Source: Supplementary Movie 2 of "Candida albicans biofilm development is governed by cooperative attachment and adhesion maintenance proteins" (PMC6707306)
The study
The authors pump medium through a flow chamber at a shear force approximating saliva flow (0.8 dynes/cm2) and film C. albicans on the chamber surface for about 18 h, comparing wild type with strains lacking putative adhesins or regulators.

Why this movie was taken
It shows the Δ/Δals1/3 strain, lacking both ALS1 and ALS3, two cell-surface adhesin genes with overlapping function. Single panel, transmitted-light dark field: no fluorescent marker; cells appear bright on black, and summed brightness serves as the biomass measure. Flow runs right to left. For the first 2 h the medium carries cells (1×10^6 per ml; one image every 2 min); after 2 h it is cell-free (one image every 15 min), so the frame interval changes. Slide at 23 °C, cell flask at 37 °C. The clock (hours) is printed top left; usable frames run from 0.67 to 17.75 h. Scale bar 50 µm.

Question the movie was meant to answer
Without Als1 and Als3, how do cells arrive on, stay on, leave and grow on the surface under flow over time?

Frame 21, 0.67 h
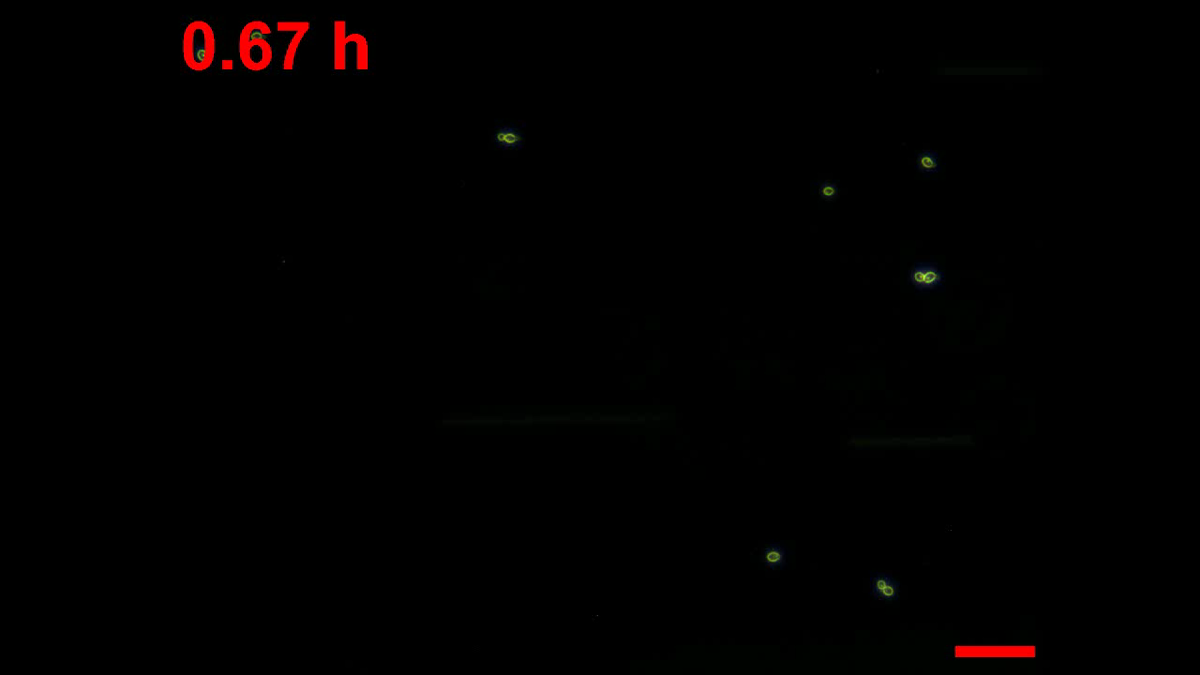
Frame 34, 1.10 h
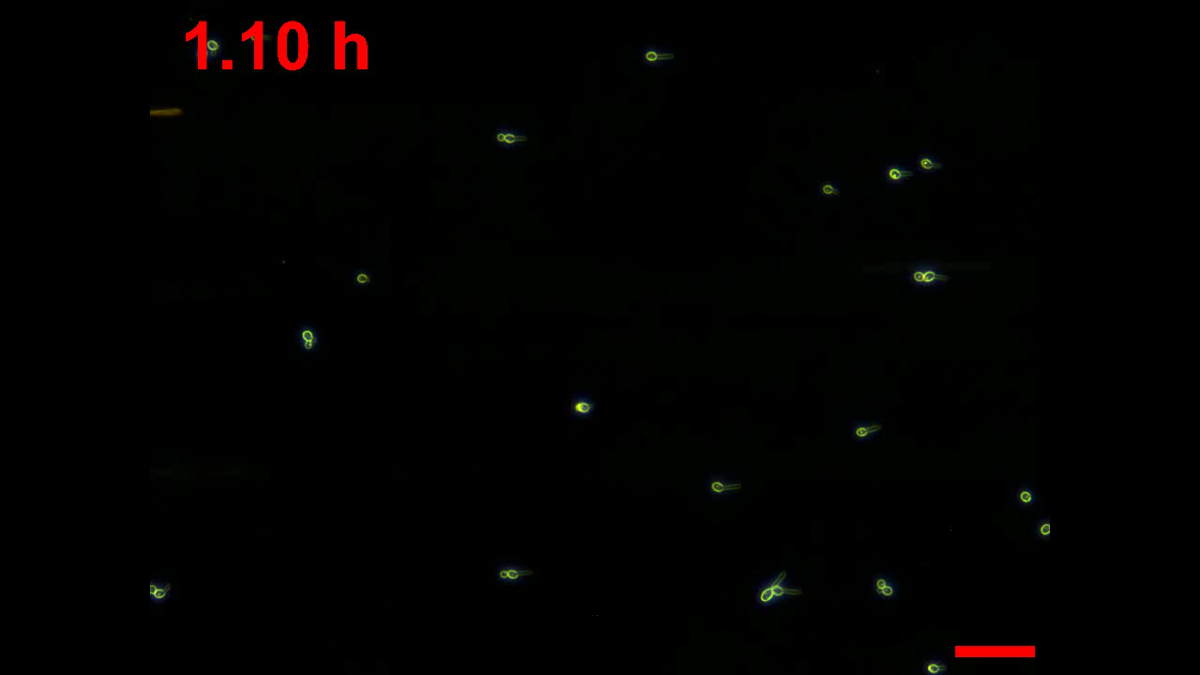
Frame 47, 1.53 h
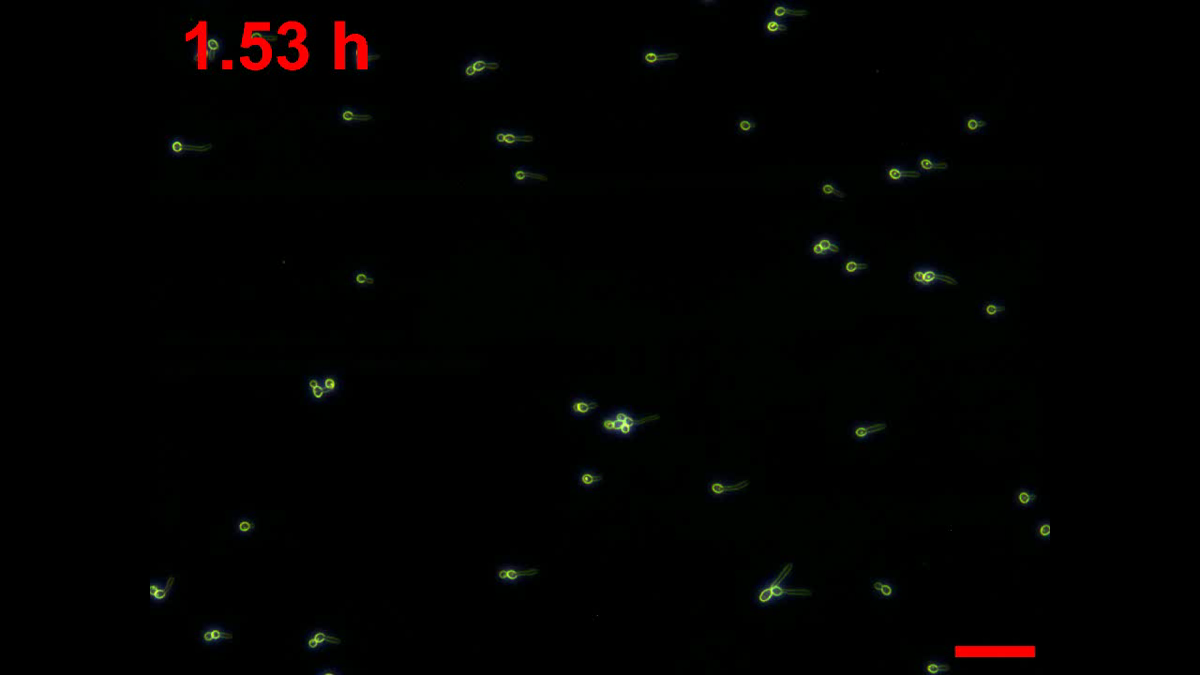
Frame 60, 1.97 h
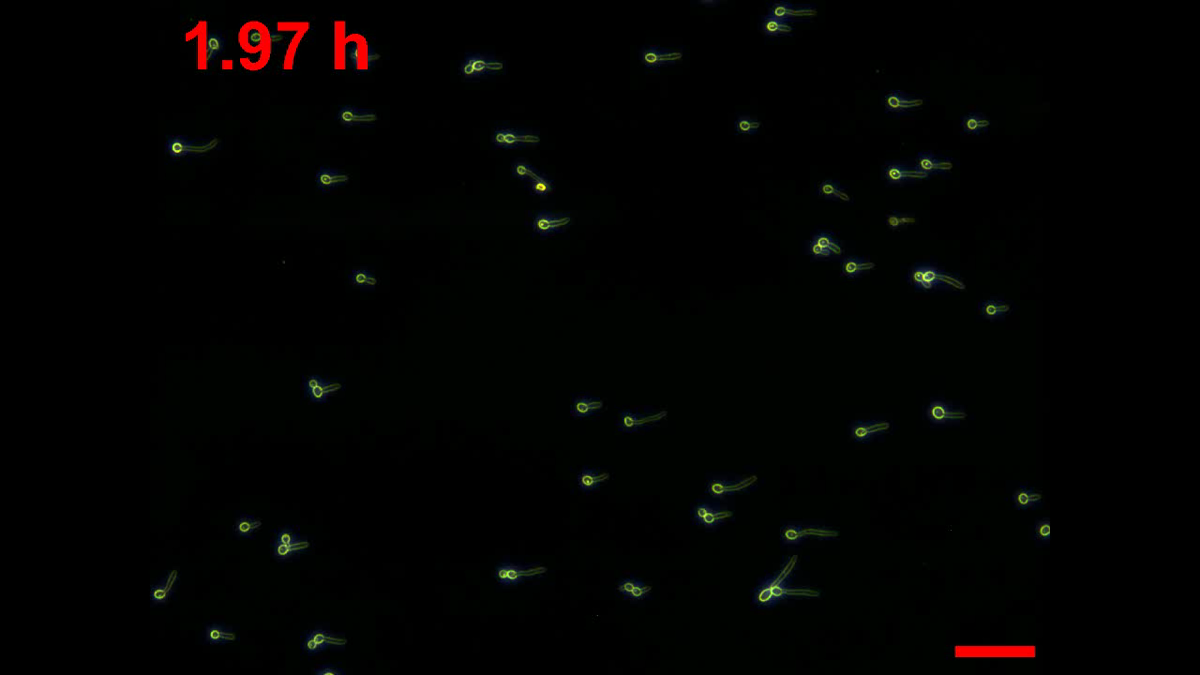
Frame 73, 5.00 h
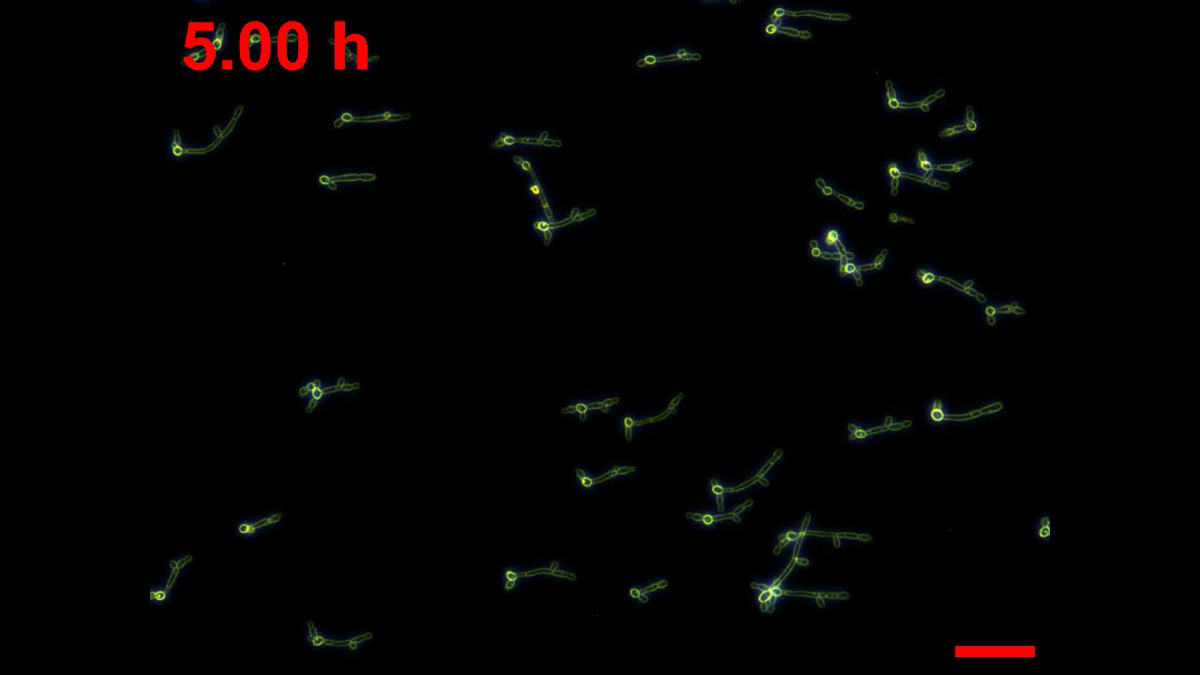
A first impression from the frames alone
Germ tubes emerge and extend mainly into the flow. Seen: by 1.5 to 3 h most tubes point upstream. Yeast seated without a clear tube also grow one on the upstream side while the body stays put. Established knowledge: hyphal tips steer by contact and external gradients, and polarity site choice responds to local cues. Inference: possible causes are an upstream-biased polarity site (mechanical tension at the contact, or washout of a secreted inhibitor), passive rotation about an upstream tether, or selective loss of cells whose tubes point downstream. In-place emergence argues against rotation alone for those cells. The notes record the orientation but do not test it as a rheotropic response.

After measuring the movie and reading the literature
Candida cells seem caught by their tube-forming end
In a film of Candida yeast under flow, first tubes point upstream in 36 of 40 objects at 2 h, mostly because cells land that way, probably held by the tube end with the body trailing downstream, though the sticking point itself was never imaged.

What cannot be tested comes first: there is no flow reversal, no no-flow control and no view of adhesins, so the cause of the orientation is inferred.

The orientation itself is real. Flow runs right to left; the paper's figure of this field is mirrored together with its arrow, so the two agree. At 1.97 h, 36 of 40 objects have their furthest tip within 45 degrees of upstream, with no frame drift.

The first reader's emphasis on emergence needs changing. Most cells landed with a tube already pointing upstream: 24 of 27 tracks with a protrusion at first sight, the three exceptions being budded or multi-tube founders. For these, hydrodynamics suffices. A cell held by its tube swings until the body trails downstream.

The harder group is yeast that looked round at landing. Only five clean cases exist here; all five germinated within 28 degrees of upstream after 14-52 minutes, their bodies moving under 3 px. Two other cells visibly swung or turned as the tube appeared, one by about 3 um downstream. Rotation of seated bodies is therefore part of the story, not all of it.

One comparison separates capture from a standing flow cue. In the dywp1 movie, cells landing with tubes are 7 of 7 upstream; round cells germinating within 40 minutes are 6 of 7 upstream, and those after 70 minutes or more 0 of 8 (Fisher p=0.0014). A standing cue should orient late germinators too; capture by a pole already committed need not. The test is post hoc, in one movie of another strain, and late germinators may differ in state. A dbcr1 cell germinated upstream after 92 minutes, making late cells 1 of 9 overall. Second tubes on the seated bodies rarely point upstream (about 1 of 21), but the first tube occupies that sector, so this says little.

I favour capture by the tube or nascent tube site, in cells whose hyphal genes were induced in the 37 C flask: about 75% for the overall pattern and 55% for the round-landed cells. An upstream-biased polarity choice remains possible, about 20%. Loss of downstream-tubed cells after landing is not seen at two-minute sampling.

The source text searched does not mention orientation, and its model draws an unpolarised yeast. Figs 3-5 were not opened. The phenomenon is known: PMC7595616 reports adherent germ tubes pointing against flow and infers tip anchoring. There, als3 deletion abolished it; here it persists without ALS1 and ALS3, on another surface at lower shear. That contrast, and five cells without a visible tube at landing, are what is left as new.

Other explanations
Upstream-biased polarity choice (tension or washout of an inhibitor), about 20%. FOR: 5 of 5 clean seated yeast here and 6 of 6 in dbcr1 germinate upstream, most with little displacement. AGAINST: the same flow leaves late first tubes in dywp1 unoriented (0 of 8). Strain difference means it is not excluded.
Rotation of an already seated body about an upstream tether: seen in 2 cells; part of the favoured account, not shown for the 5 clean cells that barely move.
Selective loss of downstream-tubed cells after landing, about 3%. AGAINST: 0 of 49 tracks shows a clear downstream first tube and only 6 short tracks exist. Loss within 2 min, or failure to be captured, is not excluded and would merge with selective capture.
Active upstream tip steering after emergence: not supported; examples bend off the axis (2 to 24, -2 to 26, 3 to -16 deg), not a full count.
Optical or registration artefact, about 2%: tubes at other angles are visible and drift is nil.

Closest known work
PMC7595616 (opened, passages), the nearest: C. albicans germinated 30-60 min, 4 dyn/cm2, plasma-coated polyurethane; the vast majority of adherent germ tubes point against flow, read as anchoring by the tube tip, an idea it credits to Wilson and Hube. Same: orientation and proposed mechanism. Differs: als3 deletion there made orientation nearly random; here it stays at 36 of 40 without ALS1 and ALS3, at 0.8 dynes/cm2 on ibiTreat in YPD. Left as new: that persistence, and 5 cells with no visible tube at landing that later germinate upstream.
PMC5715965 (opened, passages): the same group's flow-cell method; no report of tube direction in the passages found.
PMC5766240 and PMC6258133 (not opened, abstract openings only): Ywp1 is a yeast-form wall protein; the latter calls it antiadhesive.

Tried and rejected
Flow direction from cells sliding between frames: failed, centroid jitter gave equal steps both ways. Longest-tip score in WT and defg1: mixes clusters and chains (defg1 frame 60 returned one object because of background), not used; in WT only 29 of 46 objects score upstream at 1.97 h. All-object dywp1 in-place score: 8 upstream, 7 downstream of 20, R=0.16, not significant; 5 clusters or pairs removed by eye before the delay test. Delay test in the main movie: uninformative, all 5 upstream. dbcr1 in-place: 9 of 11 upstream, 2 downstream (a budded pair and a cluster). Second tubes avoiding upstream: first taken as strong evidence, downgraded because the first tube occupies that sector.

